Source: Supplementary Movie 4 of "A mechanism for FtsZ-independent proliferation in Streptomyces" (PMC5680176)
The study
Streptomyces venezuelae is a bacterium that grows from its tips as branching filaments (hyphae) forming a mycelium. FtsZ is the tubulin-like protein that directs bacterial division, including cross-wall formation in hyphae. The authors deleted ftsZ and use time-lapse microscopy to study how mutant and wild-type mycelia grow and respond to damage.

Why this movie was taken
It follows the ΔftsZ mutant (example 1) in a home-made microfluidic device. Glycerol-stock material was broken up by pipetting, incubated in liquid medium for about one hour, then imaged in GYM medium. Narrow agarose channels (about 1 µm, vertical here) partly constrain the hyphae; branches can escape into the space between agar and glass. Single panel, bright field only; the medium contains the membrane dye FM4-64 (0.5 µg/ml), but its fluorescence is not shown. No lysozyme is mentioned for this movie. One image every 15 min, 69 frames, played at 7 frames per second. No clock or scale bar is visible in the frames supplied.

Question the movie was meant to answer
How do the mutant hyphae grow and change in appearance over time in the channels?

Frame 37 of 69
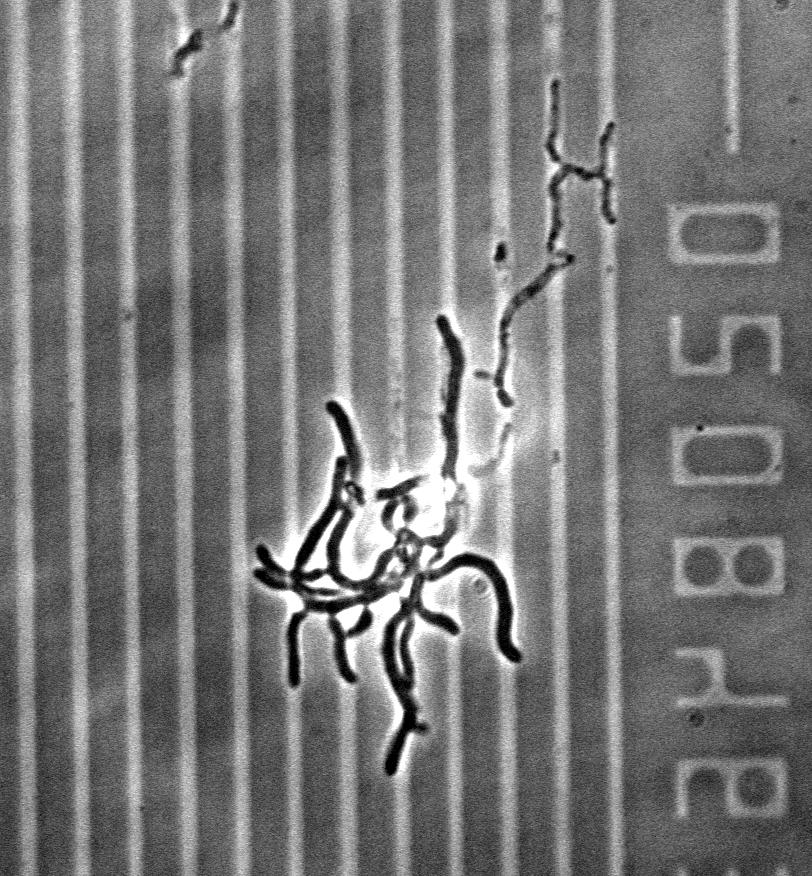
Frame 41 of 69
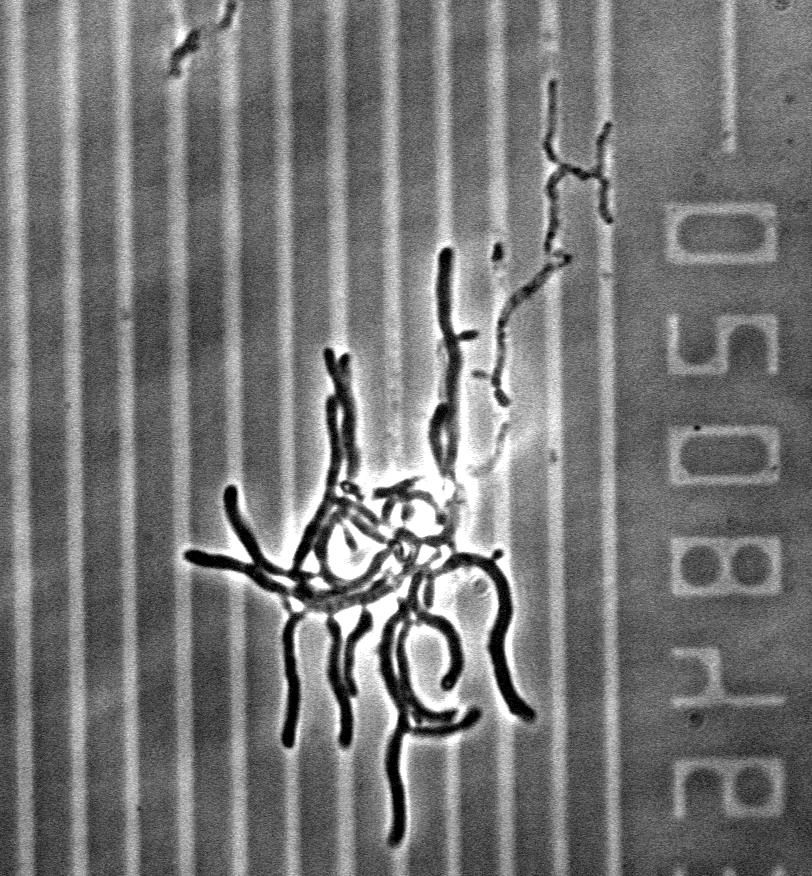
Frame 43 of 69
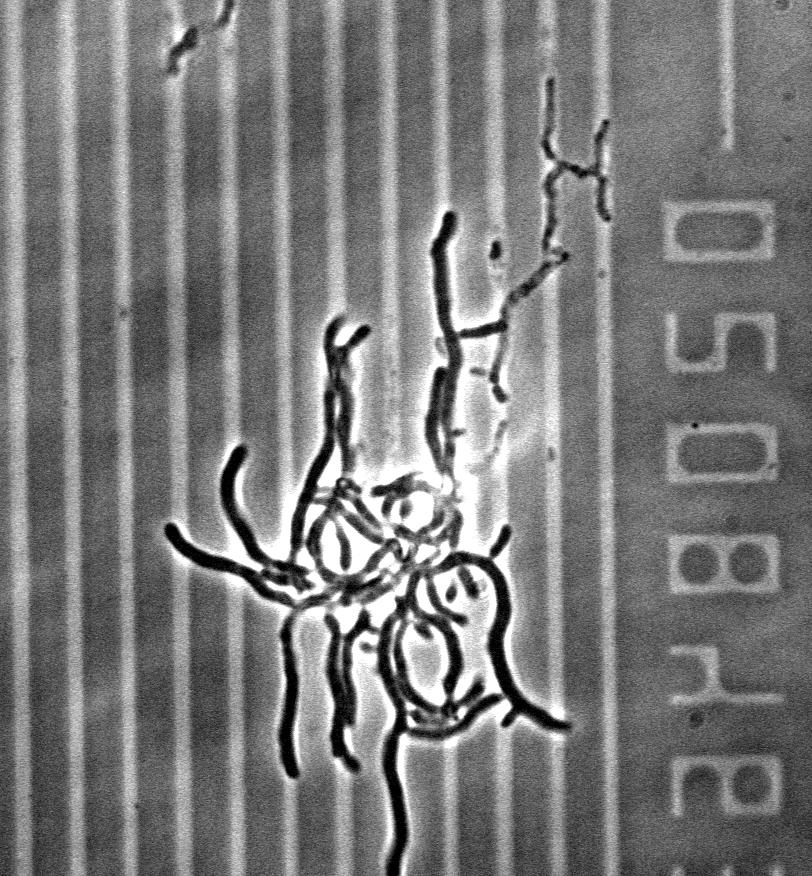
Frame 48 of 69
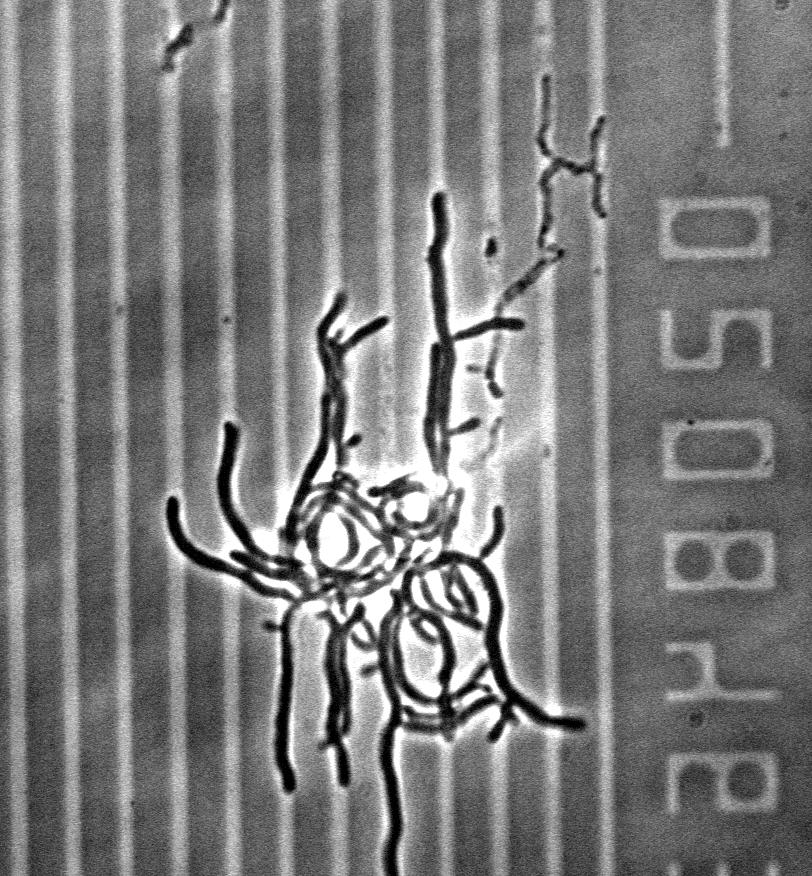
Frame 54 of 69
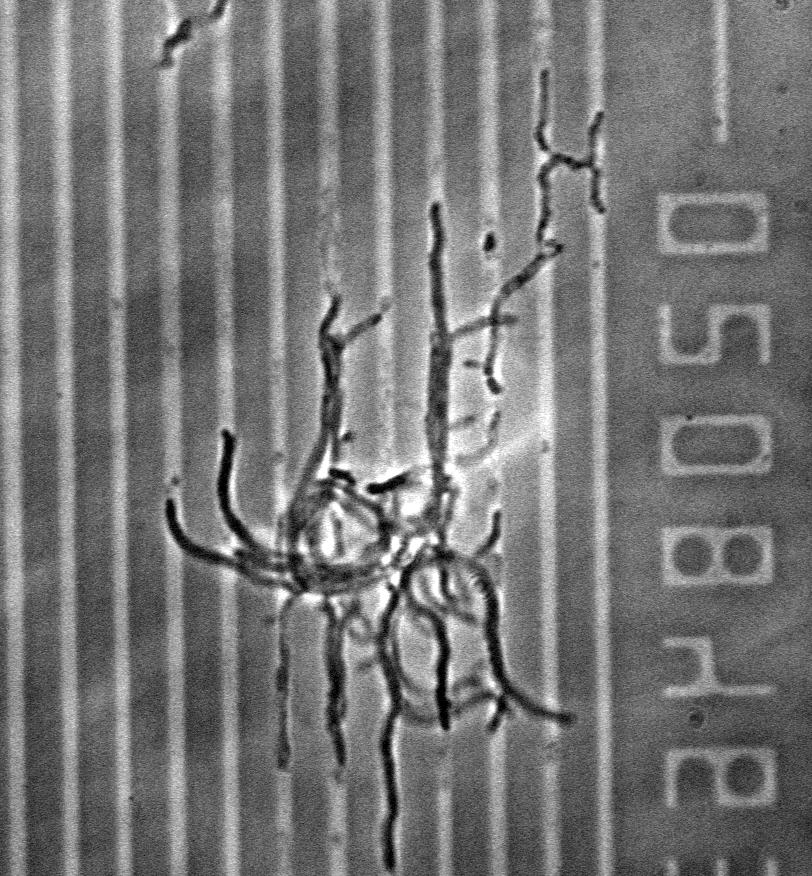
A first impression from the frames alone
Collapse comes in two mechanical steps: a shared halt with slight recoil, about an hour of standstill, then a larger shared retraction. Seen: tips extend up to frame 44, stop almost everywhere by frame 45 with a slight recoil, hold to frame 48, then pull back further at 49 while still dense. Known: tip growth needs turgor, and a stretched wall shortens when turgor falls. Inference: the first step is a partial pressure loss that briefly stabilises and the second is failure of that stabilisation. FtsZ-independent membrane plugs could act as imperfect seals. The puzzle is that the shared halt implies hydraulic connection or a common signal, yet the colony grew from two arms that must each have been closed off from the dead parent. A sealing step that later gives way has not been explained.

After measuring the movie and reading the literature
Cross-wall-less mycelium shrinks in two steps
In one of two filmed colonies of a bacterium that cannot make cross-walls, growth stopped and the filaments shrank as membrane dye flared, stayed still for about 45 minutes, and then shrank again with a second flare, an hour before the colony began to turn pale; the other colony shrank in a single step.

Whether the mycelium truly sealed its first leak cannot be tested here: there is no pressure or cytoplasmic marker, and images come every 15 min. The two-step form was seen in 1 of 2 mutant colonies; the second collapsed in one step.

Streptomyces hyphae grow from their tips under internal pressure. A mutant without FtsZ makes no cross-walls, so one wound could drain the whole mycelium. The source paper says this colony lysed in less than an hour. The pixels show a slower failure.

Against fixed marks and an idle dead hypha, tips advance until frame 44 and are stopped by 45. In that interval 6 of 11 tips recoil while 5 still gain a little. Then 10 of 11 shift slightly outward, all 11 hold still to frame 48, and 11 of 11 retract at 49. The first reader's sequence is therefore real, with corrections. Inside the hyphae the first shortening was at least as large as the second: landmarks moved a median 4.3 px and then 1.7 px, although they already moved about 2 px per frame during growth.

Movie 5 shows the same colony in membrane dye. Bright patches appear at frame 45, mostly clear by 46 and return more widely at 49. Width falls clearly in 3 of 5 hyphae at the first step and in 5 of 5 at the second. These changes together point to two losses of turgor, which is inferred rather than measured. Phase darkness is lost only at frames 53-57.

A second colony was apparently filmed in the same run, because its stage drift matches. It grew until frame 50, so a change of medium or temperature did not stop the first. It then halted, recoiled about 12 px and brightened in one interval. Halt, recoil and dye burst thus coincide in 2 of 2 colonies. Its patches did not clear quickly, which speaks against clearing as a general sign of sealing.

A transient plug and two unrelated wounds explain the first colony about equally well. Whether its two original arms are separate units is not established.

The paper partly anticipates this: some lysozyme-treated colonies stopped growing "as if turgor was lost" yet stayed dark. Its Fig. 2 panels match frame 44 and about frame 56 or later, so the intermediate stages are absent and "60 min" disagrees with a 15 min interval. E. coli can also leak, stay dark and apparently reseal. I rate this a new case of a known kind.

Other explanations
1. Drift, focus or display scaling: idle marks do not move and opposite tips all move inward at 48>49. Less than 0.02.
2. Medium, temperature or lamp change: the other colony kept growing for six more frames, apparently in the same run. About 0.05 for a shared cause. Local phototoxicity from the dye could still trigger a breach; untested.
3. Two separate wounds without sealing: the first leak drains to a lower pressure or clogs with cytoplasm, and a later wound follows. Fits both steps and the one-step second colony; fits the small outward shift less well. About 0.4, as likely as resealing.
4. Programmed arrest before lysis: the dye burst falls in the same interval as the halt in 2 of 2 colonies. About 0.05.
5. Two independent arms failing together: both hang from one dense bar; whether they are joined could not be resolved. About 0.1. The reader's puzzle, that both arms must be sealed units, is not established.

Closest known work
Nearest: PMC5680176 (source, opened). Same colony. Already reports whole-colony collapse and, under lysozyme, growth arrest with retained phase darkness. Left as new: the timing, the two-step shortening and narrowing, and the match of each step to a dye burst, in one colony.

PMC3869158 (opened, passages): E. coli after osmotic downshock can leak GFP, stay phase dark and apparently reseal. Same idea of partial failure; different organism and time scale, and no two-step shrinkage in the passages read.

PMC4909990 (opened, passages): cross-membranes in S. coelicolor, also in its ftsZ mutant; some block GFP diffusion. A candidate seal, but no lysis or turgor steps in the passages read.

Search abstracts only, not opened: PMC4990651 (cross-membranes), PMC8748795 (sepX mutants without cross-walls), PMC8372035 (beta-lactam lysis in single cells).

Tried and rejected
- Fixed-threshold tip finder failed on some tips and was replaced by gradient edges, kymographs and patch matching. The methods differ for side branches such as T9 (44>45: +4.25 px by edge, +0.3 by patch) and for some long tips.
- Patch matching along smooth hyphae slipped, so no strain-versus-length claim is made; landmarks were used instead.
- Colony 2: patch matching hit its search limit at 50>51, and edge tracking failed on one of 12 tips (d2). Its dark-pixel count did not fall clearly at the halt. Its channel-hypha widths were too noisy; three others fell at frame 51 (7.4 to 5.8, 7.1 to 6.0, 7.1 to 6.1 px).
- FM to bright-field auto-offset looked wrong (98.9 px) and was not applied.
- Early frames did not resolve whether the two arms are joined.
- Overall brightness of the two movies correlates only r=0.48; the same-run inference rests on drift (r=0.89) and a shared dark frame 59.
- Five literature searches found no report of stepwise collapse in Streptomyces; a limited search.

